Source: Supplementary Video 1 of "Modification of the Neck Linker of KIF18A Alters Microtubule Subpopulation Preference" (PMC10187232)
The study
KIF18A is a kinesin motor that works on the microtubules of the mitotic spindle. The authors change one amino acid in its neck-linker, serine 357, a reported phosphorylation site, to alanine (cannot be phosphorylated) or aspartate (mimics phosphorylation), and test what this does to the motor in dividing human cells.

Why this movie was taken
It is the wild-type member of a set of three (wild-type, S357A, S357D) filmed live after adding paclitaxel (taxol), a drug that stabilises microtubules. The cells are RPE1 (near-diploid human line). Endogenous KIF18A was depleted by siRNA and siRNA-resistant wild-type GFP-KIF18A was induced with doxycycline about 24 h before imaging. The caption says 10 μM paclitaxel was added immediately before imaging; the main text says low doses. One greyscale panel, taken to be GFP-KIF18A (brighter means more motor); no other marker is stated. 11 frames, 320 by 320 pixels; frame interval and scale are not given, and no clock or label is visible in the two frames seen.

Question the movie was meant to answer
Does the distribution of wild-type KIF18A in the mitotic cell change over time after paclitaxel is added, and if so, how and where?

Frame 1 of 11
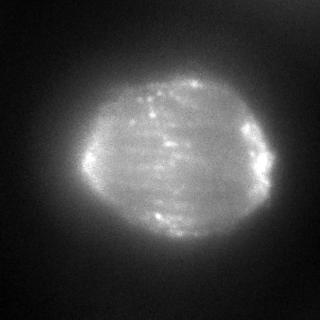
The system is the mitotic spindle of a human RPE1 cell, read out through GFP-KIF18A, with endogenous motor depleted. Spindle microtubules keep their minus ends mainly near the poles and point their plus ends toward the equator or, as astral fibres, toward the cortex. In other work, KIF18A walks to plus ends, accumulates on kinetochore microtubules and suppresses their growth and shrinkage, which helps chromosomes align. Taxol stabilises these fibres and, in other cells, promotes KIF18A accumulation at their ends (PMC6337737), so the experiment asks whether wild-type motor redistributes when its tracks change.

The bright oval is most likely the spindle itself, not the whole cell: in a companion wild-type cell with labelled microtubules, KIF18A fills just such an oval within the tubulin outline, while the cytoplasm beyond is dim. The spindle is probably near metaphase. KIF18A forms puncta and short axial streaks in a loose band across its middle, as expected for motor at kinetochore-fibre ends, and even haze along the rest of the spindle. It is more concentrated in two crescents capping the poles. Untreated wild-type cells of the same study carry similar caps, so this polar pool need not be a drug effect; it may be motor held on minus-end-proximal microtubules. No pre-drug frame of this cell is shown.

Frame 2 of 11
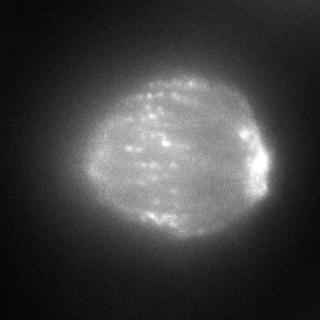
KIF18A is no longer shared evenly between the two spindle poles. The crescent at one pole has faded to a weak haze and its outline has softened, while the opposite one stays intense and sharp. A general loss of motor or bleaching would dim both poles, so this is a one-sided change: either that pole has lost motor, or the spindle has tilted and carried it out of focus. The softer edge favours tilt, but one frame cannot settle it.

The kinetochore-fibre pool becomes clearer. Its puncta and axial streaks are crisper, and some now lie on the side facing the faded pole, so the band looks wider. This could be motor on fibre ends at less tightly aligned chromosomes, or fibres newly brought into focus, which would fit a tilt. Nothing shows motor travelling from the pole to these puncta. So far, paclitaxel has not visibly stripped KIF18A from the mid-spindle.

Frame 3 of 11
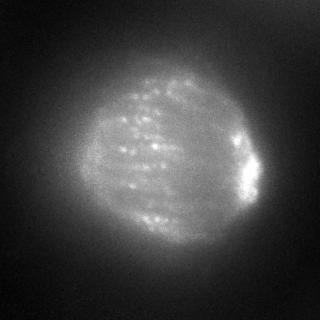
KIF18A mostly holds its arrangement while the spindle shifts and begins to broaden. The surviving polar crescent and the kinetochore-fibre puncta move together by a similar amount, and the gap between them hardly changes, so the spindle has moved as a unit rather than the motor travelling between pools. The crescent also slides slightly round the spindle end, which fits a small rotation. Across its equator the spindle widens by roughly a tenth, although its side edges blur at the same time, so part of this may be focus.

The opposite pole stays dim and diffuse, so the asymmetry was not a momentary flicker. Its blurred haze still fits either a pole out of focus or less motor there.

The brightest mid-spindle punctum keeps a faint tail pointing toward the bright pole. This probably marks one k-fibre from that pole, with KIF18A concentrated at its plus end and sparser along the lattice behind. That plus-end pool, and the polar crescent, therefore both persist; paclitaxel has not yet visibly emptied either.

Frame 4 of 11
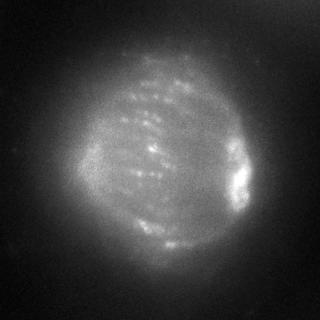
The spindle is becoming shorter and broader. The bright polar crescent moves inward with the spindle outline around it, and the gap between it and the brightest mid-spindle punctum narrows by about 3–5%, so unlike the previous step this is not simple drift. Across the equator the spindle widens by roughly another tenth. Shortening with broadening could be a real change of spindle shape as its microtubules respond to paclitaxel, or tilt and focus seen in projection.

At the dim pole, KIF18A signal partly returns as a broad, blurred patch. That favours a pole moving in and out of focus over lasting loss of motor there, though re-accumulation is possible.

Central kinetochore-fibre puncta weaken, the axial tail of the brightest has shortened and several streaks now slant, consistent with slight rotation. A new punctum at the equatorial edge of the spindle trails a faint line toward the bright pole, probably motor at the end of an outer spindle fibre. Faint puncta also begin to appear in the cytoplasm just outside the spindle, possibly on free or astral microtubules, where almost none were seen at the start.

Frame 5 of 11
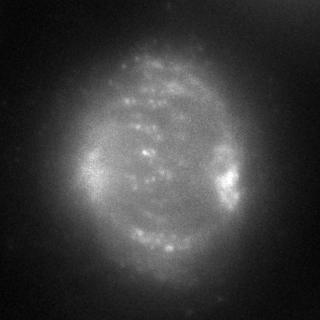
The spindle shortens again, the two polar KIF18A pools drawing closer by nearly a tenth, while it broadens further across its equator. Repeated shortening makes a brief wobble less likely. Companion cells of both mutants filmed in paclitaxel also shorten, whereas an untreated wild-type spindle of the same study holds its length, so a real drug response is probable, although tilt could contribute.

The poles are also becoming more equal: the bright crescent is dimmer and lumpier, with one half now diffuse, while the opposite patch is brighter and more compact. Reciprocal change fits a rocking spindle, but partial motor loss at one pole and gain at the other is possible. 

The brightest kinetochore-fibre punctum persists, but the central streaks continue to fragment and fade. More puncta appear along both equatorial margins of the spindle, with those on one side forming an arc. These could be motor at the ends of peripheral k-fibres or other long spindle microtubules newly in focus; no transfer from the centre is visible.

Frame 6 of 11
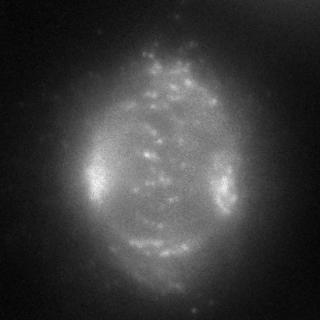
The spindle keeps shortening, the gap between its two KIF18A polar pools falling by roughly another 5–6%, while its equatorial ends extend outward and taper. Sustained approach with broadening favours a genuine change of spindle shape under paclitaxel, although tilt may still contribute.

The polar imbalance has levelled and slightly reversed: the formerly dim pole is now intense and compact, though still soft-edged, while the old bright crescent has dimmed and become patchier. Lasting motor loss at the first pole now looks unlikely; focus change from rocking, or some real re-accumulation, remains possible.

Along one equatorial margin, KIF18A puncta resolve into short, almost continuous streaks following an arc bowed between the poles. Motor is therefore probably spread along peripheral microtubule bundles, or sits on closely spaced ends within them. At the opposite margin, puncta are brighter and reach farther into the tapered tip. The central kinetochore-fibre puncta persist, including the brightest with its short tail, at about the low level of the previous frame.

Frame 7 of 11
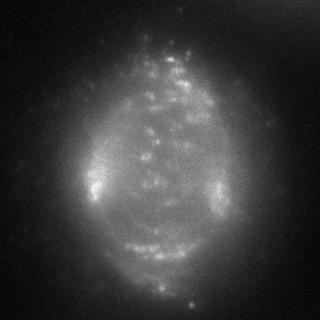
KIF18A puncta now gain at the spindle's equatorial margins while the central kinetochore-fibre pool continues the decline under way since frame 3. The brightest central punctum is duller and has lost its tail, and several neighbours are faint. Motor could be leaving these k-fibre ends, or the fibres could be drifting out of focus; no puncta can be followed outward.

The peripheral arc persists between the poles and looks more continuous, so the motor probably decorates microtubule bundles there. It lies inside a fainter outer spindle contour. At the opposite margin, puncta brighten toward the tip, and fuzzy patches appear just inside it, perhaps motor on other peripheral fibres. More faint puncta also dot the cytoplasm outside the spindle, probably motor on astral or free microtubules.

The polar imbalance is now clearly reversed: the original bright crescent is the weaker, more diffuse pole, while the other has sharpened locally. Focus or rocking still fits this. The poles approach by only about 4%, so the shortening is slowing.

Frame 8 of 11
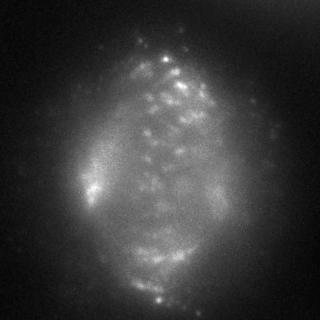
KIF18A builds up at both equatorial margins of the spindle, where its punctate signal rises by roughly half or more in this step. Beyond the peripheral arc, near one tapered tip, a short streak of motor has appeared where there was only faint signal, and puncta now lie farther out. This probably marks a second microtubule bundle, or grouped plus ends at the outer end of the equator, although a fibre entering focus would look similar. The arc itself persists but has become lumpier, with a gap near its middle, so motor on it is not static.

At the opposite margin, fuzzy patches have resolved into bright, separate clusters. Sharper focus probably contributes, but enrichment at both margins over several frames makes focus alone less convincing.

The central kinetochore-fibre pool is mixed: the formerly brightest punctum fades further, while another brightens. That is partial dimming, not clearance.

The original bright pole is now a weak haze, while the other stays intense. Their separation barely changes, so the shortening has probably paused.

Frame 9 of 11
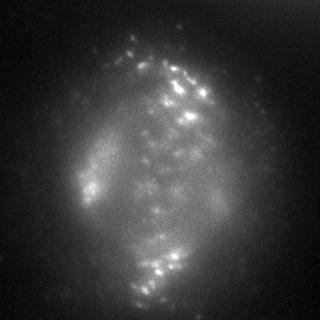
KIF18A is concentrating into fewer, brighter clusters at both equatorial ends of the spindle, roughly midway between the poles, while both polar pools dim and one sinks almost to the level of the surrounding spindle. Brightening at the two margins without a matching gain elsewhere is hard to explain by one focus shift, so this strengthens the case for real redistribution toward equatorial plus ends, although no motor can be followed from the centre or poles.

At one margin, loose patches have tightened into intense foci, and a beaded line of motor follows the outer edge of the spindle. At the other, the bowed arc and the separate outer streak have given way to a group of puncta running obliquely toward the tapered tip. The arc was therefore not a lasting bundle. Paclitaxel-stabilised microtubules are probably bundling or moving here, with KIF18A collecting at clustered plus ends; without a tubulin marker this is inference. Central kinetochore-fibre puncta stay faint.

With one pole so diffuse, spindle length can no longer be judged closely, but no further shortening is evident.

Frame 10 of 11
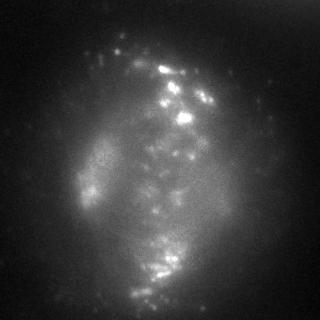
KIF18A's clusters at the equatorial margins now look like lasting structures, and their build-up has levelled off. Three inner foci at one margin stay in nearly the same arrangement, shifting slightly together, while the one nearest the spindle centre absorbs its side lobe and becomes brighter and more compact. The beaded outer line is less stable: it has split into a short row of puncta and an intense streak with a thin tail. That shape fits motor crowded at one end of a microtubule bundle, probably its plus end, with sparser motor along the lattice.

At the opposite margin, separate puncta have given way to short slanted streaks, suggesting motor along bundles or on closely spaced ends.

The one pole still visible dims further; the other is now indistinguishable from spindle haze. A few central puncta sharpen, so the kinetochore-fibre pool is recovering contrast rather than being cleared. Polar loss with stable margins and brighter central puncta fits net redistribution toward the equator, though no transfer is visible and focus may contribute.

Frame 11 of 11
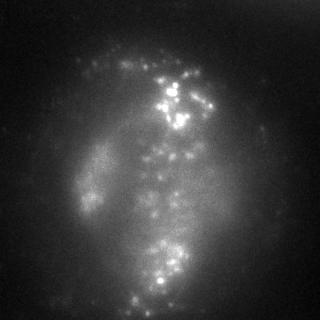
KIF18A ends the movie concentrated in a band across the spindle equator, brightest at its two outer ends, where the clusters are still remodelling without gaining much signal overall. At the margin with the brightest foci, the inner groups persist and are now partly linked by small puncta into a curved chain. The one nearest the spindle centre has become lobed again, so the compaction of the previous step was not lasting. The intense outer streak has given way to weaker, separate puncta, while a neighbouring cluster has stretched into a beaded line, probably motor on a microtubule bundle and at its plus ends.

At the opposite margin, slanted streaks have become a rough ring of puncta. Both patterns could reflect reorganised peripheral bundles or small asters, which paclitaxel promotes in other mitotic cells (PMC4015978).

The remaining polar pool dims further and the other stays lost in haze. Central kinetochore-fibre puncta brighten again, to about their frame 3 contrast. Overall, wild-type KIF18A shifts from the poles toward the equator, most strongly at its margins, although its route is unseen and focus changes contribute.

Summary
KIF18A walks toward microtubule plus ends and, in other work, collects on kinetochore fibres and damps their dynamics. Paclitaxel stabilises those tracks. The frame interval is unknown, so times are frame numbers. The bright oval is the spindle rather than the cell, judging from a companion wild-type cell with labelled tubulin.

In frame 1 the motor caps both spindle poles, with weaker puncta and streaks across the middle. Similar caps occur in untreated wild-type cells. From frames 1 to 7 the spindle shortens by about a quarter, then holds as far as its fading pole allows, while its width across the equator grows by about 40–50% over the movie. One pole fades and returns by frame 6, the other fades steadily after frame 4, and both decline after frame 6; focus and rocking contribute. Central puncta weaken from frame 2 to 8, then regain contrast by frame 11. Puncta at the two equatorial margins build from about frame 5, rise steeply in frames 7–9 and then level off in remodelling clusters. Faint puncta also multiply outside the spindle from frame 4. Chromosome separation is not visible.

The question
Wild-type KIF18A distribution does change: it shifts from the poles toward the spindle equator, where it condenses into foci and beaded lines, most strongly at the equator's outer ends. Frame 1 shows polar dominance, frame 6 the mixed state, and frames 9 and 11 equatorial dominance. The central pool dims but recovers. Build-up at clustered plus ends is the likeliest reading, in line with reports that taxol promotes KIF18A accumulation at k-fibre ends (PMC6337737).

The answer is partial. Margin puncta brighten about fourfold on one side and severalfold on the other while total signal falls by a fifth, so bleaching cannot create them, but their source is unseen and tilt, focus and bleaching affect polar brightness. There is no kinetochore marker, no pre-drug frame and one cell. The S357A companion ends with a similar bright equatorial band and faded poles; the S357D cell already shows streaks along equatorial bundles in its first frame. An untreated wild-type cell keeps its polar caps until anaphase, which supports a drug effect without proving it.

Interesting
First, the margin clusters form a curved chain and a rough ring in frame 11. They could be peripheral k-fibre ends, bundles of other spindle microtubules, or small asters. Confidence is moderate for microtubule ends, low for asters. Live tubulin and kinetochore labelling, with fixed staining for γ-tubulin and NuMA, would test this.

Second, the spindle broadens as it shortens. Both mutant cells in paclitaxel also shorten, while an untreated wild-type spindle holds its length, so suppressed microtubule dynamics is a likely cause. Tilt could exaggerate it. Z-stacks with pole and tubulin markers, plus a vehicle control, would help.

Third, central puncta recover while margin clusters stop growing and the visible pole keeps dimming. Motor may leave the poles for plus ends throughout the equator, or come from the cytoplasm. Confidence is low, because focus affects both pools. Photoactivation or FRAP of each pool would distinguish these sources.

